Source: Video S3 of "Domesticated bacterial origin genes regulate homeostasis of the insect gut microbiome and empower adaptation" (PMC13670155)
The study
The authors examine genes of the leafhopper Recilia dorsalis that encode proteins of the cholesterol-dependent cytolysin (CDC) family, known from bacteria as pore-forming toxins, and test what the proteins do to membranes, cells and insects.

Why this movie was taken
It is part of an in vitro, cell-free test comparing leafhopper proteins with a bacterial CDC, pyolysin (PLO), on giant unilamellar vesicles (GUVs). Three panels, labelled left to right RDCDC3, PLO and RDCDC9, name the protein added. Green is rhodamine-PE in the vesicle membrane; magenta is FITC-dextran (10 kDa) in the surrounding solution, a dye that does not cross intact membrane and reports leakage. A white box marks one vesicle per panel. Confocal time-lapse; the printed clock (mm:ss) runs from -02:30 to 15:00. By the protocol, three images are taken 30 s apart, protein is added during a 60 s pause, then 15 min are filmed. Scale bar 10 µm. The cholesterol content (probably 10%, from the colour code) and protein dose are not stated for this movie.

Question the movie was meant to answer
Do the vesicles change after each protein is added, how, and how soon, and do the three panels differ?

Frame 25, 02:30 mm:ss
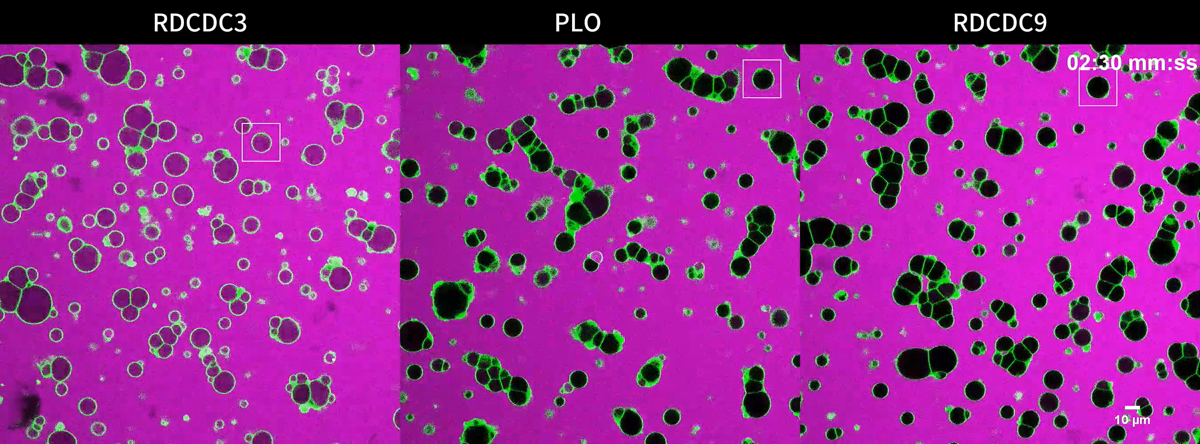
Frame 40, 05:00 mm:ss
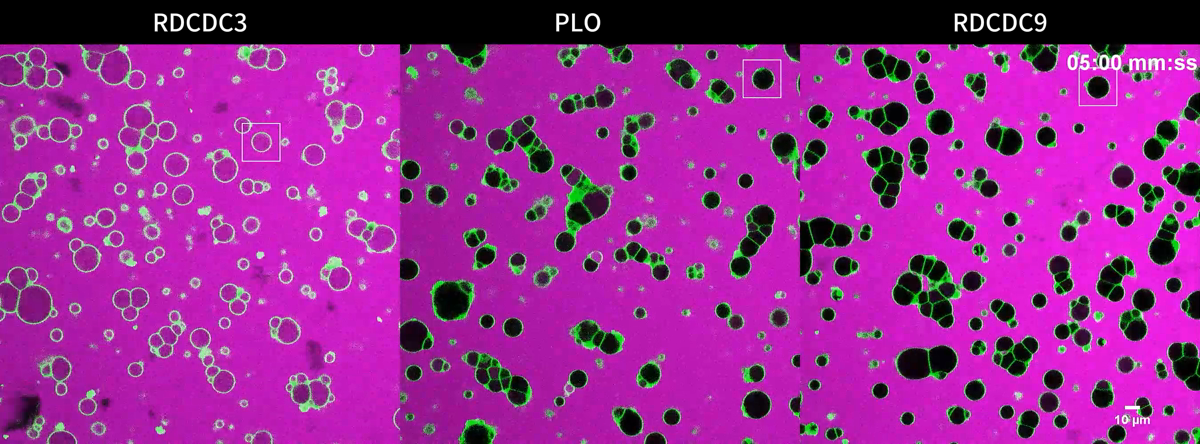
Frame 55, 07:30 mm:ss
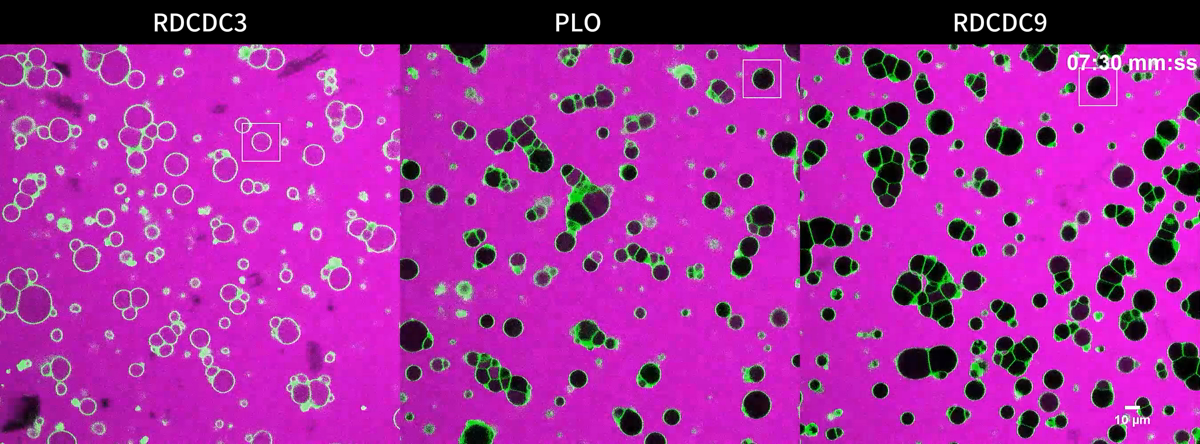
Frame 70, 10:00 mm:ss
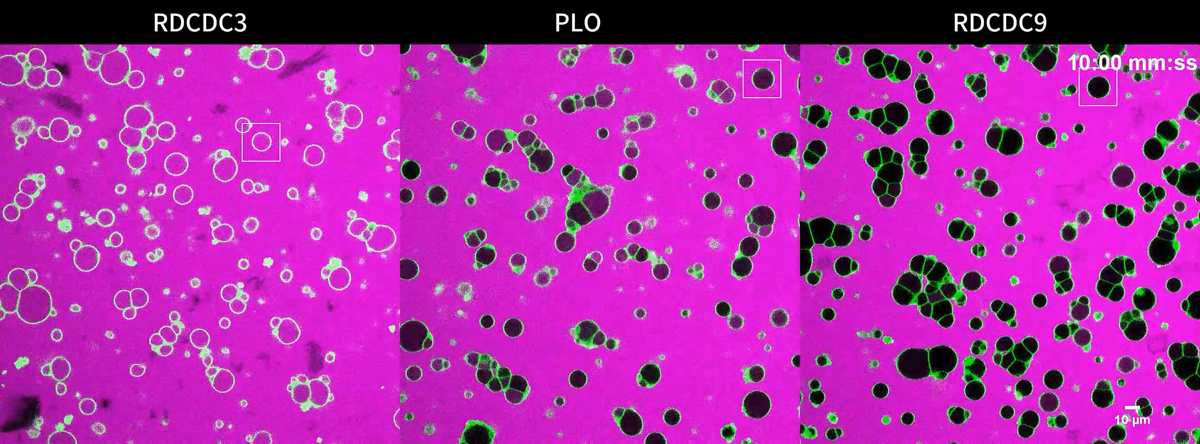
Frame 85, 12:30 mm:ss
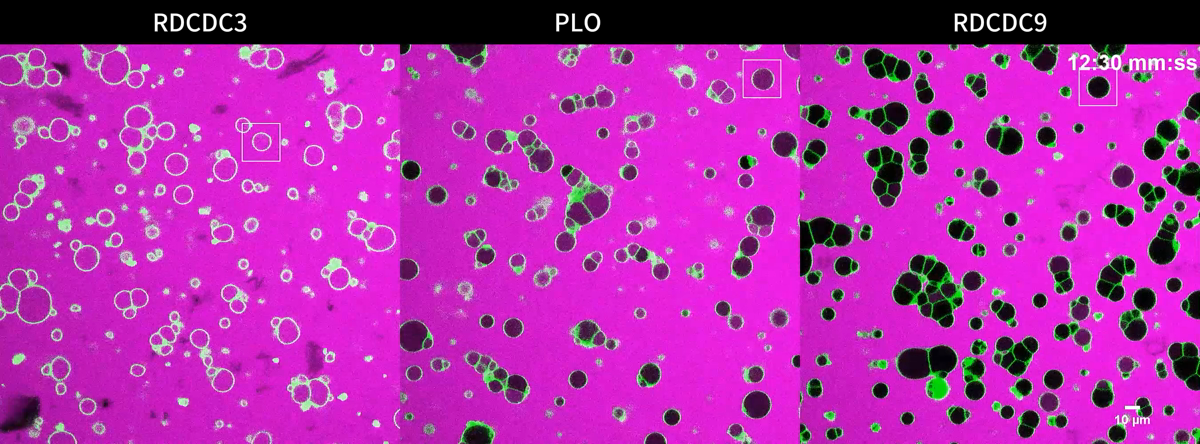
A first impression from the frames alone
After filling, some small and thick-walled RDCDC3 vesicles lose their lumen and condense into compact lipid lumps. Seen: the small partner is an open ring at 02:30, smaller and blurred by 05:00, and a solid rhodamine-PE lump by about 06:00, which lasts to 15:00. The thick-walled vesicle still shows a hole at 05:00, closes it by about 06:30 and stays a lobed solid body. The nearby pair shrinks toward fuzzy dots. Larger vesicles only narrow. This weakens the notes' statement that RDCDC3 vesicles do not collapse: the loss is gradual and strongest in small ones, so a count of abrupt vanishings missed it. Inference: once pores let water and solute pass, nothing holds the volume, and steady membrane loss or folding into patches closes the smallest vesicles first. It could be a second, post-pore action of RDCDC3. A focal shift is possible but less likely, because neighbours in the same plane stay sharp.

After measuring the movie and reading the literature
Leafhopper toxin makes leaking vesicles shrink into lumps
After the leafhopper protein RDCDC3 makes artificial membrane bubbles leak, most of them keep shrinking for about 15 minutes and many of the smallest close into compact lipid blobs; the bacterial relative PLO does this more slowly in mid-sized bubbles, but the two cannot be told apart in the smallest or largest.

Vesicles treated with RDCDC3 do more than fill with dye. Most go on narrowing for the rest of the film, and many small ones end as solid rhodamine-PE bodies. The named cases are real: the small partner's centre rises from 45 to 226 as its hole closes between about 04:30 and 07:30, slightly later than stated, and the thick-walled vesicle closes and becomes lobed.

What cannot be tested comes first. There are no z-stacks, raw intensities, pore-locked mutant or simple-pore control, so membrane loss, folding and optical-plane effects are not separable. PLO appears in one film.

Counts support the observation. Section radius falls by more than 1 px in 95 of 105 RDCDC3 rings here, and in 70/80 and 68/77 in the RDCDC3 10% cholesterol panels of Videos S1 and S2. With RDCDC6 or RDCDC9, or without cholesterol, few rings do so (27 of 543 across the three movies). Among RDCDC3 rings below 8 px, 88 of 135 with stable centres close.

Is this just what leaking vesicles do? PLO narrowed 20 of 92 rings. Many are cluster rearrangements, but at least two isolated tiny ones resemble RDCDC3 vesicles. Over the same 6.5 minutes after 40% filling, RDCDC3 rings of 5-8 px lost 1.30 px (n=51) and PLO rings 0.31 px (n=21). At 3-5 px (0.98 against 0.81, n=16 and 6) and 8-14 px (0.70 against 0.38, n=36 and 4) they were not separated. So RDCDC3 is faster in mid-sized vesicles of one film; a separate second action is not shown.

'Smallest first' may be partly geometry: a constant loss of true radius, cut by one plane above the glass, gives the roughly size-independent loss of radius squared measured in S3 and S1. Lumps brighter than their starting rims favour packed membrane, but closed PLO calls are often brighter too, and in-plane rhodamine totals scatter around 1. Some lumps may include drifting aggregates.

The paper states 'gradual deformation' after penetration at 10% cholesterol and measures only dye entry; for this movie it says RDCDC3 is stronger and faster than PLO. The images of Figures 3 and S9 could not be opened.

The kind is known: listeriolysin O disrupts membrane beyond its pores and depletes large GUVs, and melittin condenses liposomes into lipid bodies. What is left is the single-vesicle time course for an insect CDC. A PLO film with matched filling, z-stacks and a non-inserting RDCDC3 would decide the rest.

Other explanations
1. Any large CDC pore lets tension contract a leaking vesicle; RDCDC3 is only faster or makes more pores (about 50% as the full mechanism; compatible with the best explanation). For: PLO rings also narrow after filling, with no separation at 3-5 or 8-14 px. Against: four-fold difference at 5-8 px.
2. Focus shift or vesicles leaving the plane (about 15% as main cause). For: one plane; small ones fade; the loss in radius squared is roughly size-independent above the closing size in S3 and S1 (about 20-29 and 27-32 px2), as a constant radius loss cut at fixed height would give, so the smallest may close partly by geometry. That rule is imperfect: slopes -0.62, -0.99, -0.98, and 13 px2 for the four largest S2 rings. The authors aligned XY only. Against: narrowing in all three RDCDC3 10% panels and in few rings of companion panels, some possibly filmed in the same trial.
3. Drifting aggregates landing on vesicles (about 5% for the named cases, real elsewhere). Flecks sit beside the small partner by 10:00 and one pair carries a lump at the end, but the named ring narrows smoothly before that.
4. Osmotic or dilution effect of adding protein (about 5%). Against: rare with RDCDC6, RDCDC9 and at 0%.
5. Bleaching: rejected; RDCDC3 panel rhodamine rises 18.8 to 22.8.

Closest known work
Nearest: PMC4841516 (opened in passages). Listeriolysin O, a bacterial CDC, goes on to remove membrane after pores form, and flow cytometry shows fewer GUVs over 3 um with LLO, not with lysenin or without cholesterol. Same: protein family, cholesterol need, membrane disruption beyond permeabilisation. Differs: population endpoint in the passages read; no single-vesicle narrowing curve or lumen closure.
PMC3705284 (opened in passages): melittin 'phased shrinkage' of giant liposomes to condensed, dense lipid bodies. Same end state; differs in agent, lipid and speed.
PMC3659287 (opened in passages): pneumolysin on GUVs; no shrinkage in passages read.
PMC13670155 (source, opened): 'gradual deformation' only.
Left as new: the measured slow narrowing and closure of single vesicles under an insect CDC, with size dependence, and the faster rate than PLO in 5-8 px vesicles of one film.

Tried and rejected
First tracking run gave no output and was rewritten. My earlier claim that filled PLO vesicles barely shrink used unequal times after filling; the matched test narrowed it to 5-8 px rings. Comparison by clock time (01:30-08:30: RDCDC3 -1.30, PLO +0.03 px at 5-8 px) was not used as proof because PLO had hardly filled by then. PLO closure counts include rearrangements and tracker errors. Lipid mass balance not pursued: one plane, display-scaled, near-saturated lumps. The 20% cholesterol row was not tracked. The first reader's special weakness of small vesicles was not upheld apart from geometry. Literature searches gave nothing closer.

